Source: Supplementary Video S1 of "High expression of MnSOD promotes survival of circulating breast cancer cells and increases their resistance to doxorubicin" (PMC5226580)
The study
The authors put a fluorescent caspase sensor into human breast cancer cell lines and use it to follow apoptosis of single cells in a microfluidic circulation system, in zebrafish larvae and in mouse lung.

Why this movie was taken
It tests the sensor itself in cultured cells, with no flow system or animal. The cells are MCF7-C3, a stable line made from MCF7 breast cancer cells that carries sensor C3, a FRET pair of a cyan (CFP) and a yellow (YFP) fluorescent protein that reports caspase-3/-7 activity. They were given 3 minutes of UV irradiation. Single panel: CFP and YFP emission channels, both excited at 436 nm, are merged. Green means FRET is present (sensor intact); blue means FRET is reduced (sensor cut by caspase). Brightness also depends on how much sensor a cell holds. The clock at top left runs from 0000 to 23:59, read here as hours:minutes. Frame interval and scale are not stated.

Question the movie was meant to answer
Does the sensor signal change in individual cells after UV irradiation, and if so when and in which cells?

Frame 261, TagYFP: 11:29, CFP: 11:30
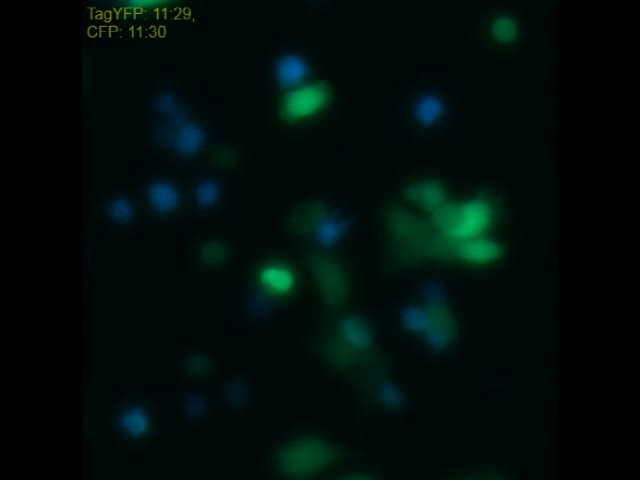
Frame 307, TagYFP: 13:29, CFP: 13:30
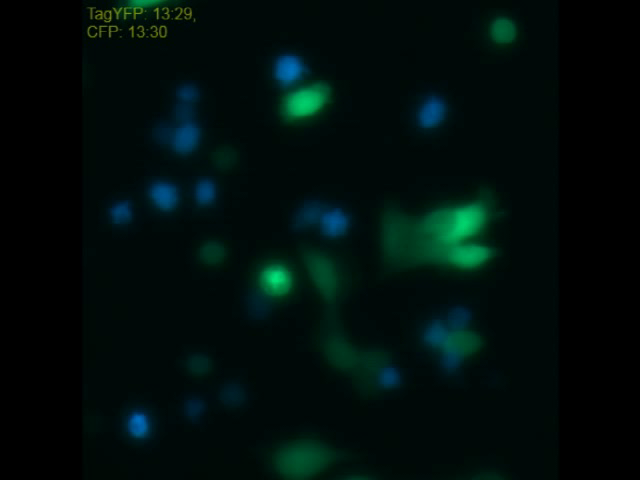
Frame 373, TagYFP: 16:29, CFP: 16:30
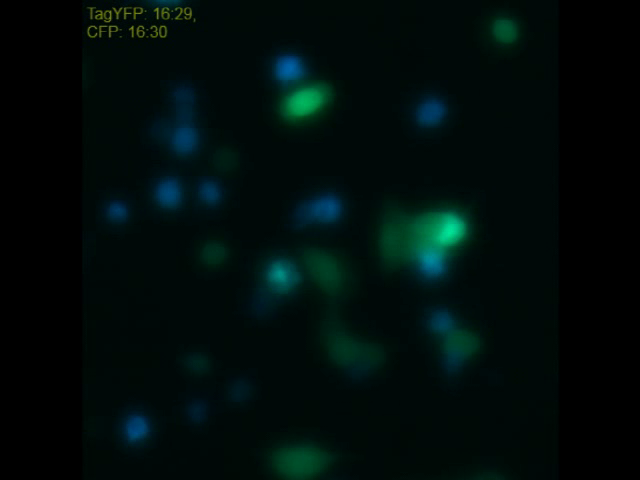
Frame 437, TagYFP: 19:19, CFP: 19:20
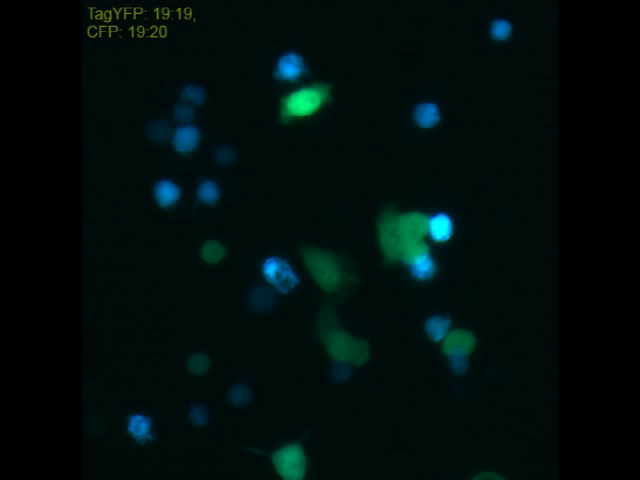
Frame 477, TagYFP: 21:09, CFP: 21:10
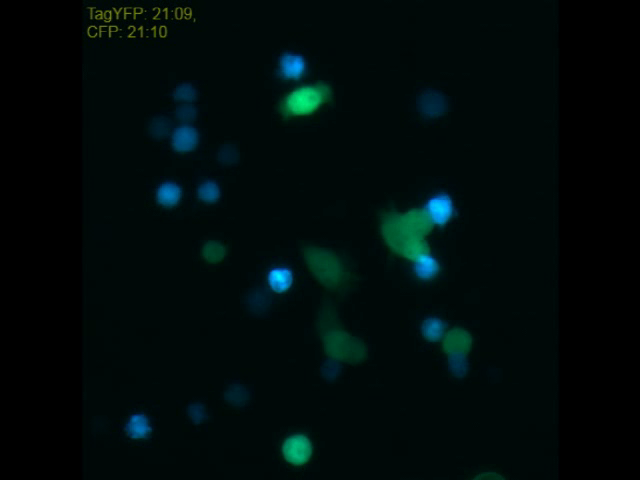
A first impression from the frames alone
Two partly shifted cells look more FRET-dominated again as they dim and enlarge just before disappearing. Seen: the compact, partly shifted cluster ball is replaced by a dimmer, flatter, more FRET-dominated form at 11:30, and the bottom sphere leaves a dim, larger, more FRET-dominated remnant at 23:10. Established: a cut linker cannot rejoin. Inference: if the partial shift came from an acidic or ionically altered cytoplasm quenching YFP, membrane rupture would return the remaining sensor to medium pH and restore the YFP signal while it leaks out. That would link the plateaus and the way the cells vanish, and would mean a plateau need not be caspase cleavage. Rivals are departure of the ball over a dim cell, and lifting between the sequential YFP and CFP exposures.

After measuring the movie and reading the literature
One dying cell's caspase signal partly reverses
One UV-treated cancer cell shifted about a fifth of the way towards the "caspase on" colour, drifted back over about half an hour and then lost its fluorescence; a second cell left only one ambiguous greenish smear, and why the first reversed is untested.

The tests that would show why the colour reversed (direct YFP imaging, a pH or permeability marker, permeabilisation, a replicate movie) do not exist here, so only the observation can be judged.

The sensor in these MCF7 cells turns from green to blue when caspases cut it. Most dying cells here shift far and stay blue. The first reader named two partly shifted cells that seemed to go back towards green as they vanished. One of the two holds up.

The cell at the top of the right-hand cluster rounded up between 9:30 and 10:50 while its YFP/CFP display ratio fell from about 1.93 to 1.51. It then climbed to 1.70 by 11:20 and about 1.75-1.8 at 11:30, with neighbours steady. The recovery began while the cell was still bright: CFP fell 17% and YFP 10% between 11:00 and 11:20, and the large loss came afterwards. So it starts before the dimming, together with mild swelling. It is uniform and centred on the cell, which argues against a blue cell passing over it, although the blue excess covers a somewhat smaller area than the ball.

The bottom cell held about 1.55 for five hours, then gave a single faint streak, cut by the frame edge, at 1.85-1.94. Dim skirts of this same cell read as high with no change of state. A left-edge cell is equally ambiguous, and two other partly shifted cells show no reversal. The count is therefore one clear case of five examined. Of eight fully blue cells, six kept their colour while dimming, one very dim one turned bluer and one slightly greener.

The proposed cause, YFP quenching relieved when the membrane opens, is not shown. YFP never rises, and a compact, blebbing sphere stayed green for hours. Faster loss of cut fragments than of intact sensor fits about as well, in a model that I assumed. Overlap remains a lesser rival: a teal neighbour plausibly explains a dip in another cell, and Supplementary Fig. S1B plots a very similar dip without comment.

The paper's passages, Fig. 1 and supplement do not report the reversal. The nearest paper opened, PMC5253725, describes probe release after cleavage; YFP sensors are known to be pH sensitive. What is left as new is one cell whose partial shift reversed before its signal was lost, a modest caution and no more.

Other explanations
1. A blue body over a green cell departs (about 0.2 for the top cell). Against: CFP excess is concentric and grows while the same ball contracts. For: excess area smaller than the ball, and a similar false recovery plausibly occurs in this movie: the top green cell dips to about 1.8-1.9 at 3-5 h with a teal cell at its lower edge and is back near 2.1 once that cell goes at 6:30, although the rise starts up to 30 min earlier.
2. Neighbour haze exposed as the cell dims (about 0.05 as sole cause). It can distort values after 11:40; haze-subtracted ratios still recover to 1.69-1.81 by 11:30.
3. Defocus. Against: refocus at 19:20 changes the bottom cell's brightness 57 to 95 but its ratio only 1.54 to 1.57. Remains open for the dim bottom streak: defocused skirts read 1.83.
4. Movement between YFP and CFP exposures. For the bottom streak: elongated, at the frame edge, uneven ratio. Against: both channels trace the same path, centroids within 1.2 px. Cannot give three successive rising points in the top cell.
5. Autofluorescence or debris after sensor loss: possible for bottom and left-edge ghosts; not for the top cell at G about 130.
6. New sensor synthesis: unlikely in 30 min while YFP falls (inference).
7. Low-light or compression bias. Against: calibration flat to G 5, 7 of 8 blue cells do not turn greener, recompression moves the ratio the wrong way. For: one very dim blue cell reads greener (0.58 to 0.65), so small last-point changes such as the left-edge one are unsafe.

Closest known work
Nearest opened: PMC5253725 (passages): ECFP-DEVD-EYFP cells; necrotic cells release the soluble probe without ratio change, some release it suddenly after cleavage (secondary necrosis), on average 45 min-3 h later. Same: caspase FRET probe, signal loss after a shift. Left as new: partial ratio recovery starting before the loss, in 1 cell; no such recovery in the passages read.
PMC8471286 (opened): YFP-based FRET sensors are pH sensitive and artefact prone; under 20% of an ATeam change put down to pH. Same: the proposed kind of non-specific change. Differs: ATP sensor, hypoxia.
PMC3103529 (passages): MCF7 with SCAT3, similar filters; no reversal in the passages read.
PMC6203740 (passages): necroptosis FRET sensor and release timing; different sensor.
Search listing only, not opened: PMC5607329 (YFP acceptor pH and bleaching), PMC4355673 (anastasis; ends in survival, unlike here).

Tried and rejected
Blue body over a green cell in the top cell: made less likely, not excluded. Focus: refocus control. Haze as sole cause: subtraction. Low-brightness bias: calibration, blue-cell controls, recompression. Small left cell and teal neighbour as repeats: the small cell's greening came mostly from an adjacent green cell; the teal neighbour's final values are residual light beside a bright green cell. First left-edge value (3.22) was contaminated by the cell below and was redone. A scan of abrupt losses gave over 80 events, many of them cell edges, overlaps or duplicates; used to pick cells, not to count. First tracking of the centre sphere was misplaced and was redone.

